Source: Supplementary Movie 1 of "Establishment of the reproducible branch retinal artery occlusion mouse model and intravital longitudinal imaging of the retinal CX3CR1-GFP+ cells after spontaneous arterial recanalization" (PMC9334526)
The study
The authors develop a way to target a single retinal vessel in living, anaesthetised mice. Rose bengal, a photo-thrombotic agent, is injected intravenously and a 561 nm laser is projected onto the chosen vessel (13.1 mW, 27 s in their protocol) through a custom confocal microscope. They then follow blood flow and CX3CR1-GFP+ inflammatory cells over days.

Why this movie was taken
It is a real-time view of the modeling procedure in the retina. Single panel; red shows retinal vessels. The dye behind the red signal is not stated for this movie (the paper uses far-red lectin for vessels, TRITC-dextran for flow, and Rose bengal). The strain is not stated either. The microscope records up to 90 frames per second. The printed clock runs from 0.000 to 0.979 s, with playback marked x0.1; where this falls within the 27 s exposure is not stated. A "BRAO site" label and arrow mark the target late in the movie. No scale bar is visible.

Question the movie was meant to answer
What happens to the signal in the targeted vessel and its neighbours during the procedure, where and when?

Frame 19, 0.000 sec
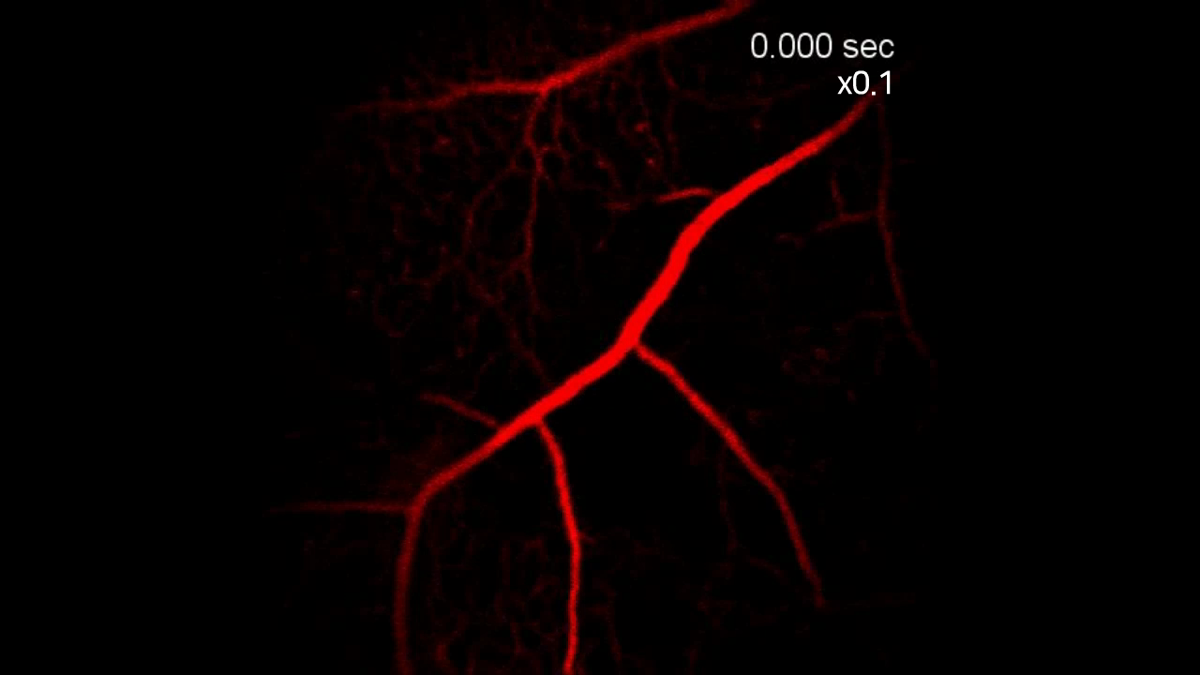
The inner retina is fed by arteries that radiate from the optic nerve head, branch into arterioles and supply capillary beds that drain into veins. These are end arteries with few collaterals, so closing one starves the neurons in its territory. The procedure exploits this: Rose bengal excited at 561 nm is known to generate singlet oxygen, which injures endothelium and lets platelets aggregate into a clot at the illuminated spot.

Here a large trunk narrows as it gives off successive side branches, and its flanks are nearly free of capillaries. Both features suit an artery running outward from its wide end, though a single frame cannot show flow direction. The neighbouring large vessel connects to a dense capillary mesh and may be a vein, but that is a guess.

At clock zero the trunk and its main branches carry almost continuous signal, so the tree looks open. One spot is already slightly weaker: just beyond the short side branch, the lumen loses less than a tenth of its signal. Where the clock falls in the exposure is not stated, so a small platelet deposit could already be present. The signal fills the vessel width without brighter edges, which favours dye in the plasma over a wall label, although near-saturation could hide the walls. The distal trunk is dimmer than the nearby descending branch, perhaps because it lies off the focal plane. Continuous signal does not prove that blood is moving.

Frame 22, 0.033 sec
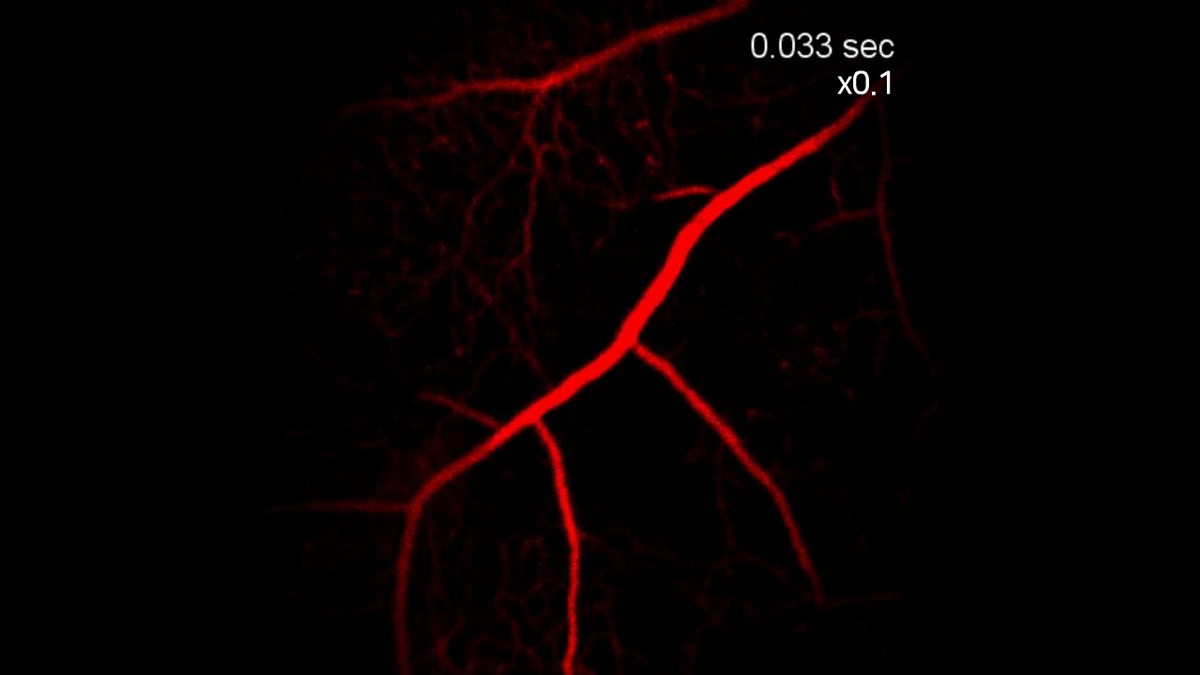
The arterial tree stays open over these 33 ms: the trunk and its main side branches keep the same calibre and there is no visible leak. The slight loss of dye signal across the trunk just beyond the short side branch persists at the same place, about a tenth of the lumen's signal. Its persistence argues against a passing blood cell. A small platelet deposit on the wall is possible if the exposure began before the clock started, but the dye does not identify it. In other photothrombosis work, clots take seconds to minutes to build, so little growth would be expected here.

Steady signal elsewhere also fits flowing blood. Blood in large retinal arteries of anaesthetised mice averages roughly 10 to 23 mm/s (PMC6516827), but evenly mixed plasma dye carries no pattern that would reveal the movement. The interval is also only a fraction of one heartbeat, too short to judge pulsation.

Some capillaries beside the descending branch show slightly more clearly, but faint segments elsewhere also vary. Slight tissue motion through the focal plane probably explains this; red cells passing in single file could contribute. It is not evidence of new perfusion.

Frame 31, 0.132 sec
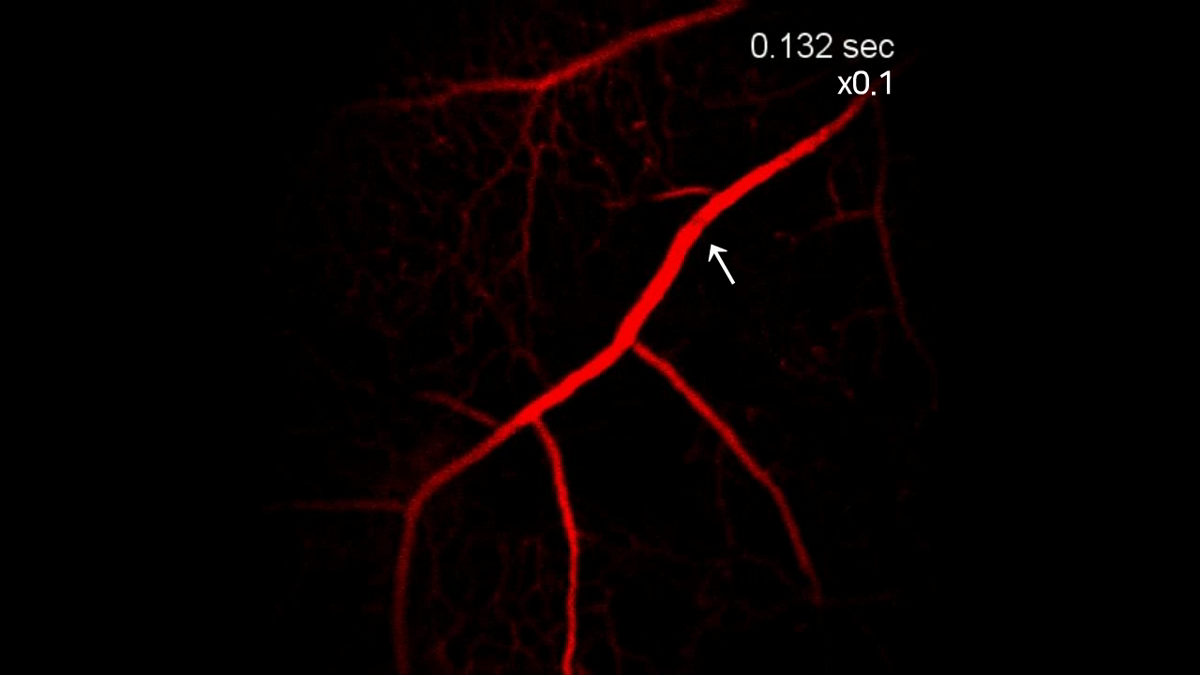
The trunk's weak spot deepens. Just beyond the short side branch, the dye-signal loss that was barely discernible earlier becomes a distinct thin notch across the lumen from about 0.088 s, removing roughly 15% of the signal. It stays at the same place through 0.132 s, and the arrow shown from about 0.110 s points at it.

Because the notch holds its position, a passing blood cell is unlikely if blood is moving at normal arterial speed. A small platelet aggregate held on the wall could exclude dyed plasma and deepen the notch as it grows or shifts. Continuous bleaching of dye under the laser could also dim the spot, though flow should carry bleached plasma away as a dim tail, and none is evident; near-saturation could hide a weak one. The frames cannot yet separate these explanations.

The vessel is not closed: dye still fills the trunk and branches on both sides at similar calibre. Capillaries far from the target vary slightly, probably through focus.

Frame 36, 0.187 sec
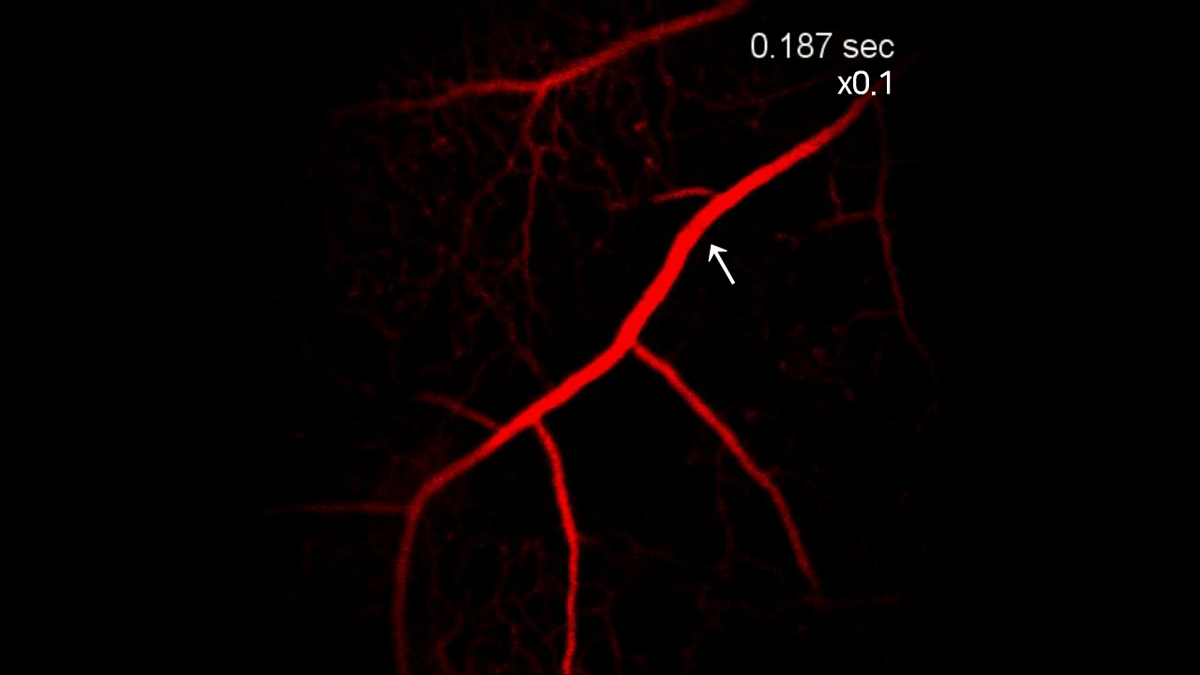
The targeted artery regains most of its dye signal at the notch, but not all. The loss is still clear at 0.143 s, then weakens sharply at 0.154 s and remains faint through 0.187 s, while its centre lies roughly a third of a vessel width farther outward. The trunk keeps its calibre and the branches beyond stay filled, so no occlusion has formed.

A loosely attached platelet aggregate that was nudged along or flattened against the wall would behave this way. So could a small focus change that mixes more dyed plasma from above or below into the image, and no dark fragment is seen travelling downstream. Brief local bleaching followed by inflow of fresh plasma is less likely, since the notch persists.

At the same moment the trunk just beyond the descending branch brightens abruptly, while the upstream trunk hardly moves. A pulse shifting the retina through the focal plane probably explains this rather than increased flow, and the same pulse may have disturbed the notch.

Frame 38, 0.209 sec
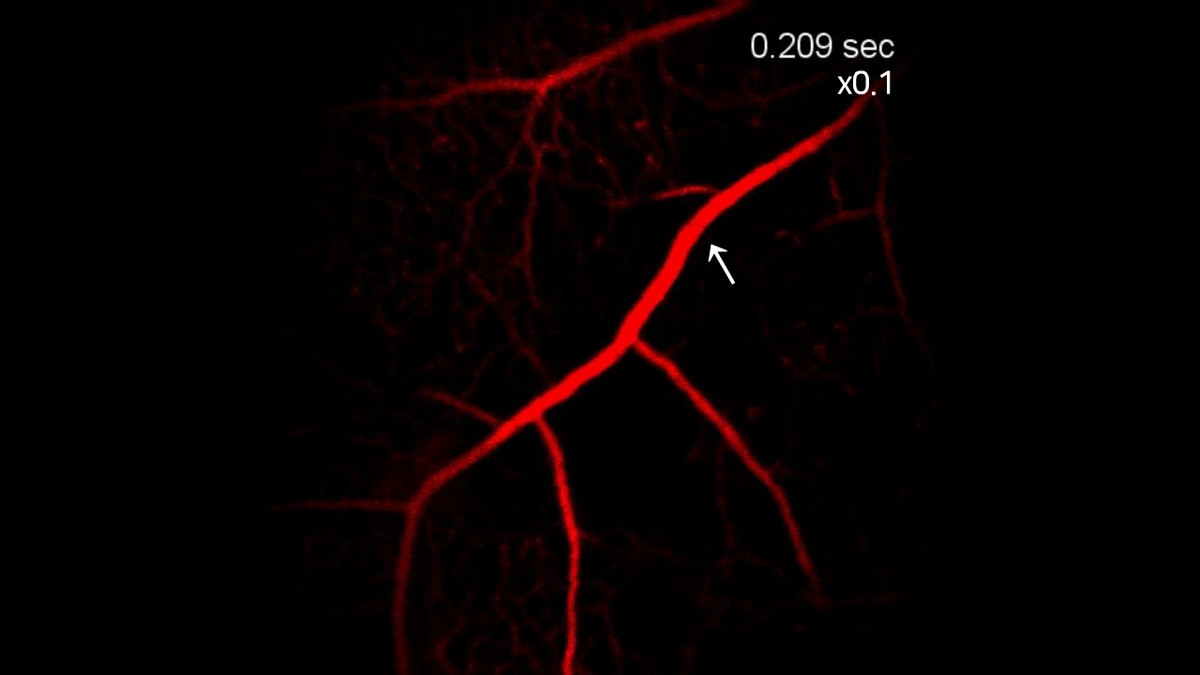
The targeted artery stays open for these 22 ms, and the faint loss of dye signal just beyond the short side branch persists across part of its lumen. It is about as weak as at 0.187 s, so whatever causes it has neither grown nor left. A thin platelet deposit on the wall remains possible; the dye cannot identify it. The side branches beyond the target remain continuous, at about the same calibre.

The brief brightening just beyond the descending branch now fades, and the neighbouring large vessel and some capillaries dim a little. These changes without any change of width fit the retina leaving the focal plane with the pulse or breathing better than arterial constriction or loss of flow. Endothelial injury could already be under way, since dye in the lumen does not report it.

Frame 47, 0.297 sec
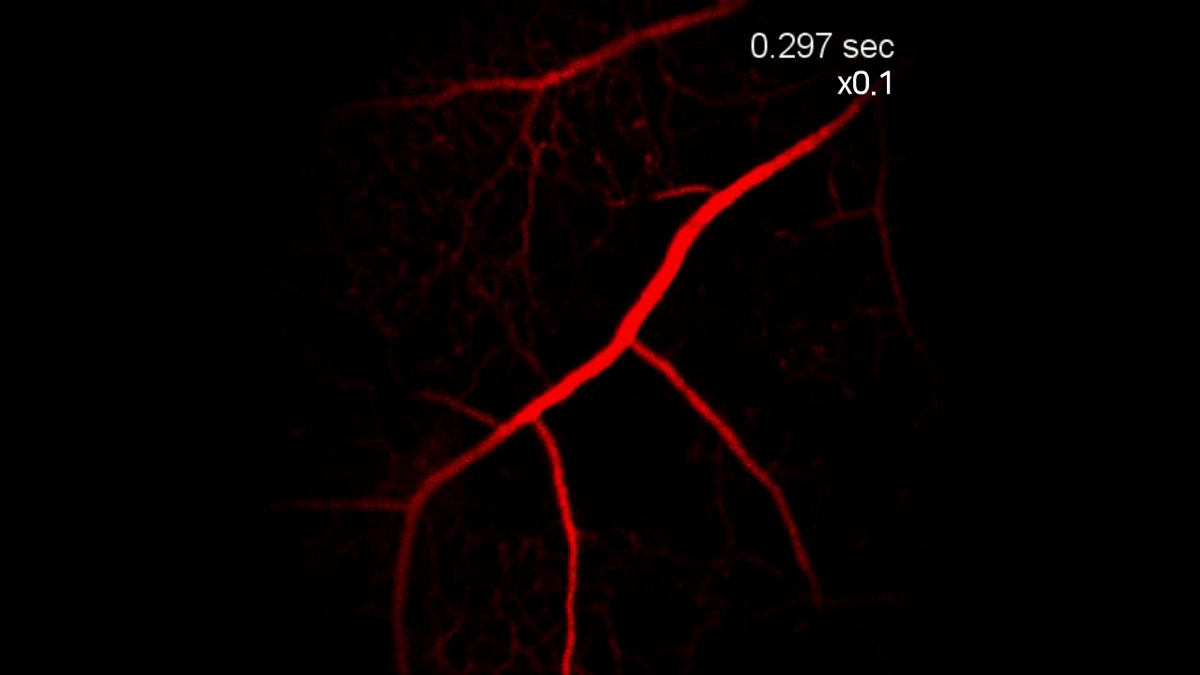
The targeted artery again loses more dye signal at the same place just beyond the short side branch. The notch never cleared: it remains faint to about 0.23 s, then deepens gradually to about a tenth of the lumen's signal by 0.297 s. The arrow beside it disappears only in the last frame. The trunk and the branches beyond stay filled at similar calibre, so the artery is still open.

A weak spot that persists and waxes and wanes at one site fits a small body held on the wall, such as a platelet aggregate, better than repeated unrelated events. Its shallowest phase followed a pulse-like shift of the tissue and it deepened again afterwards. Changes in flow or focus through the cardiac cycle could therefore modulate how much of it shows. Dye bleached by the laser and accumulating when flow slows is an alternative. The vessel itself shifts slightly by 0.297 s, so movement of the retina through focus could contribute too.

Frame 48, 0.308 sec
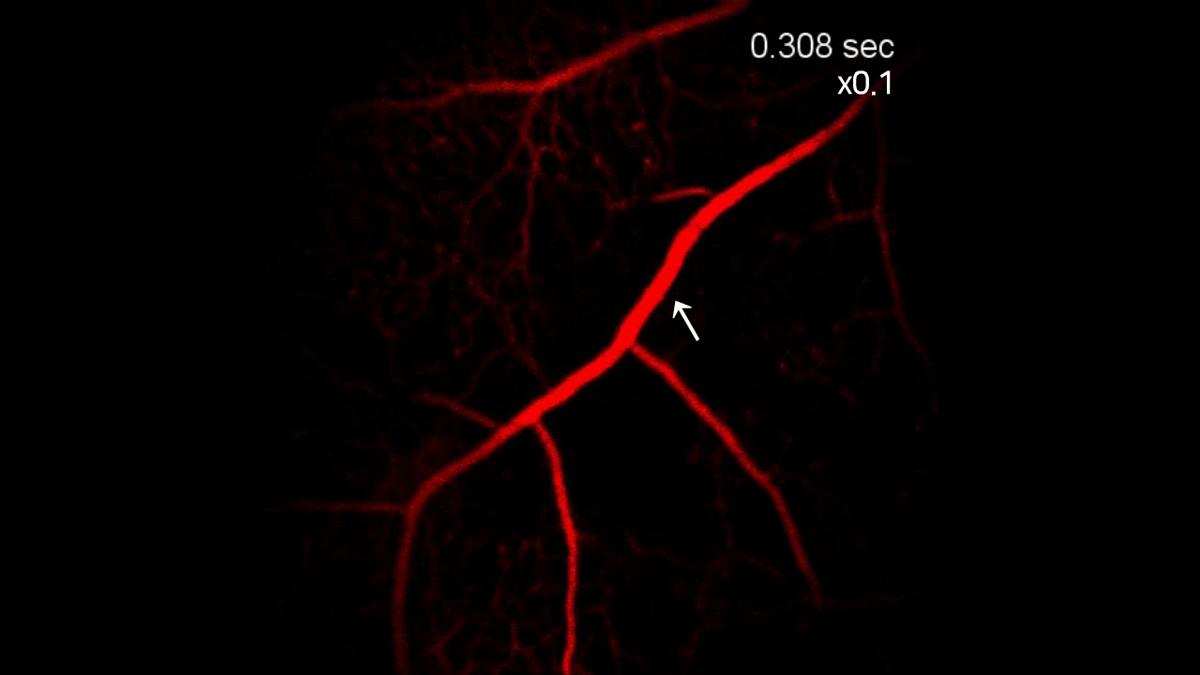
The targeted artery stays open over these 11 ms, and the weak notch in dye signal just beyond the short side branch persists at the same place on the vessel. At arterial speed a blood cell should have moved on, so a body held at the wall remains likelier. The notch is a thin line across the lumen, with dye on both sides and no dim tail leading away, which gives no support to bleached plasma being carried downstream. A thin aggregate seen edge-on could look like this. A fine overlying structure could also shade the vessel, although the notch's changing depth makes that less likely.

The arrow, now shown again, has moved ahead to a segment farther along the trunk that is still evenly filled; the notch has not moved there. The distal trunk and its branch points shift together without narrowing, consistent with tissue movement, probably from pulse or breathing, rather than constriction.

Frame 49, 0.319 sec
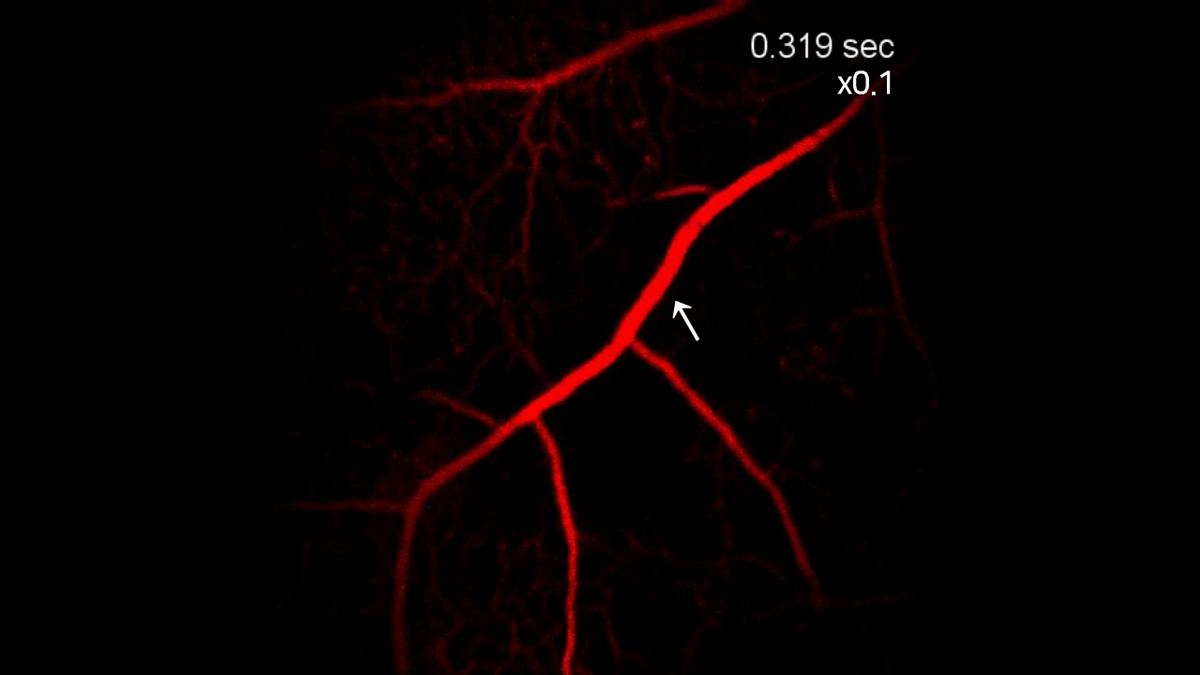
The targeted artery remains open for another 11 ms: dyed plasma still fills the segment at the arrow evenly, and the trunk and side branches keep their calibre. There is no sign of leak, constriction or a closing plug. Known photothrombotic clots need far longer to build than one frame, so injury to the endothelium could be under way without any visible sign.

The thin notch in dye signal upstream of the arrow persists, hardly changed. The trunk and its branch points shift slightly together, probably because pulse or breathing moves the retina. These shifts are too small to tell whether the notch travels with the vessel wall, as an attached platelet deposit should. Slight changes in the capillary mesh beside the descending branch fit movement through focus and do not show altered perfusion.

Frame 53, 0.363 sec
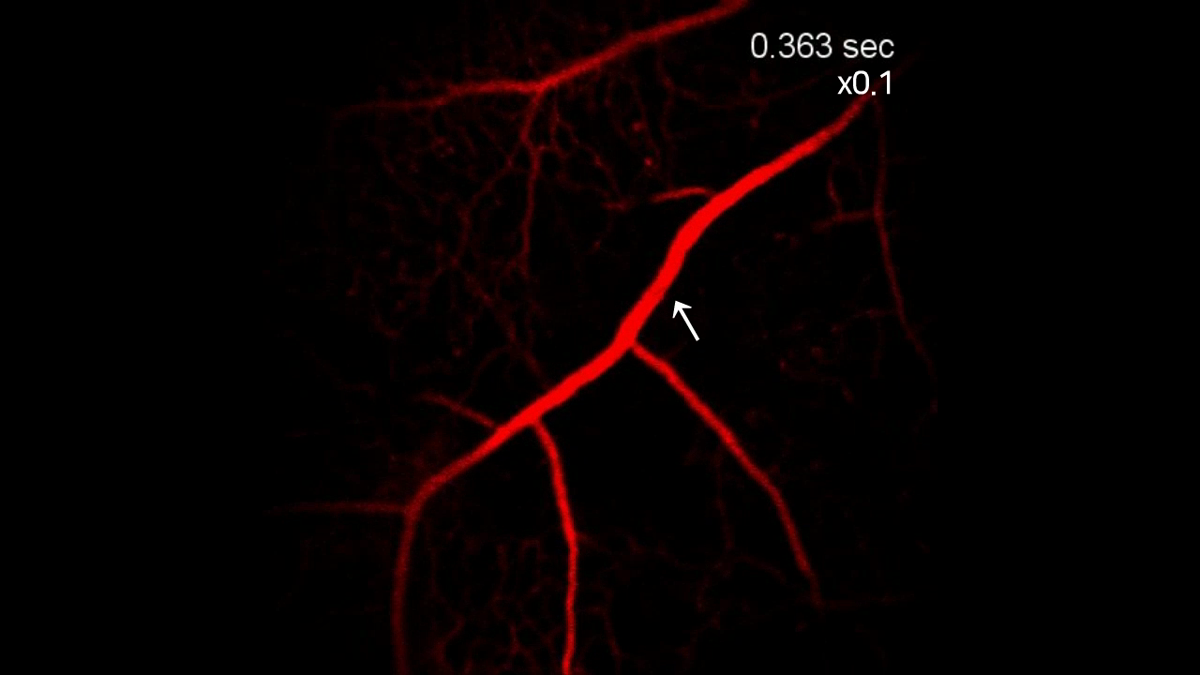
The body causing the notch breaks away from its site and starts to travel down the artery. The notch holds just beyond the short side branch through 0.330 s and begins to shift at 0.341 s. By 0.352 s its old site is evenly filled, and a faint dark patch lies about one and a half vessel widths farther out; by 0.363 s the patch has moved another two to three widths, to the segment the arrow marks. Dyed plasma still fills the trunk and branches at about the same calibre.

A loosely held platelet aggregate pulled off the wall by flow would do exactly this. If the trunk is about 26 µm wide (a guess from typical mouse retinal arteries, PMC6516827), it briefly moves at about 6 mm/s. That is slower than free arterial blood, so it probably drags or rolls along the wall. Release coincides with an abrupt brightening just beyond the descending branch, about 0.21 s after the previous one. That spacing fits a heartbeat in an anaesthetised mouse (186 to 302 per minute, PMC6516827), so a systolic surge may have dislodged it. A treatment beam being steered along the vessel is an alternative.

Capillaries beside the neighbouring vessel become clearer at the same time, most simply through focus, and this does not show more perfusion.

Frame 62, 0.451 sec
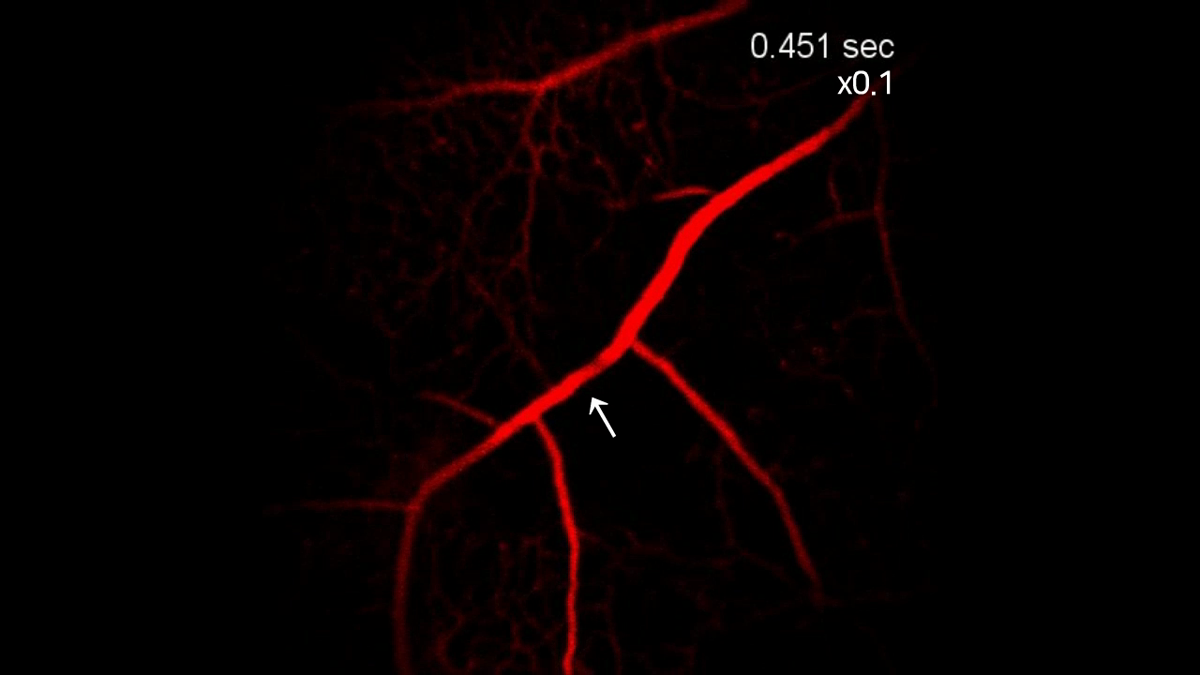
The dark body continues down the targeted artery and slows. From the segment marked earlier it covers the rest of the way to the origin of the long side branch by about 0.407 s. It then creeps on past that branch by only one to two vessel widths by 0.451 s, removing more of the lumen's dye signal as it goes, now over a third at its deepest. Dyed plasma still fills the trunk and branches beyond it, and the lumen behind it is full again, so the artery is not occluded.

A travelling platelet aggregate is the best reading. It follows the trunk's curve without leaving the lumen, and it slows where the side branch takes part of the flow and the trunk narrows, so it fills more of the cross-section and probably drags on the wall. A treatment beam steered along the vessel would have to trace the same curve within a tenth of a second, which is less likely but not excluded.

The arrow advances with the body, so it tracks this object rather than marking one fixed target. Capillary changes remain small and scattered, probably from focus.

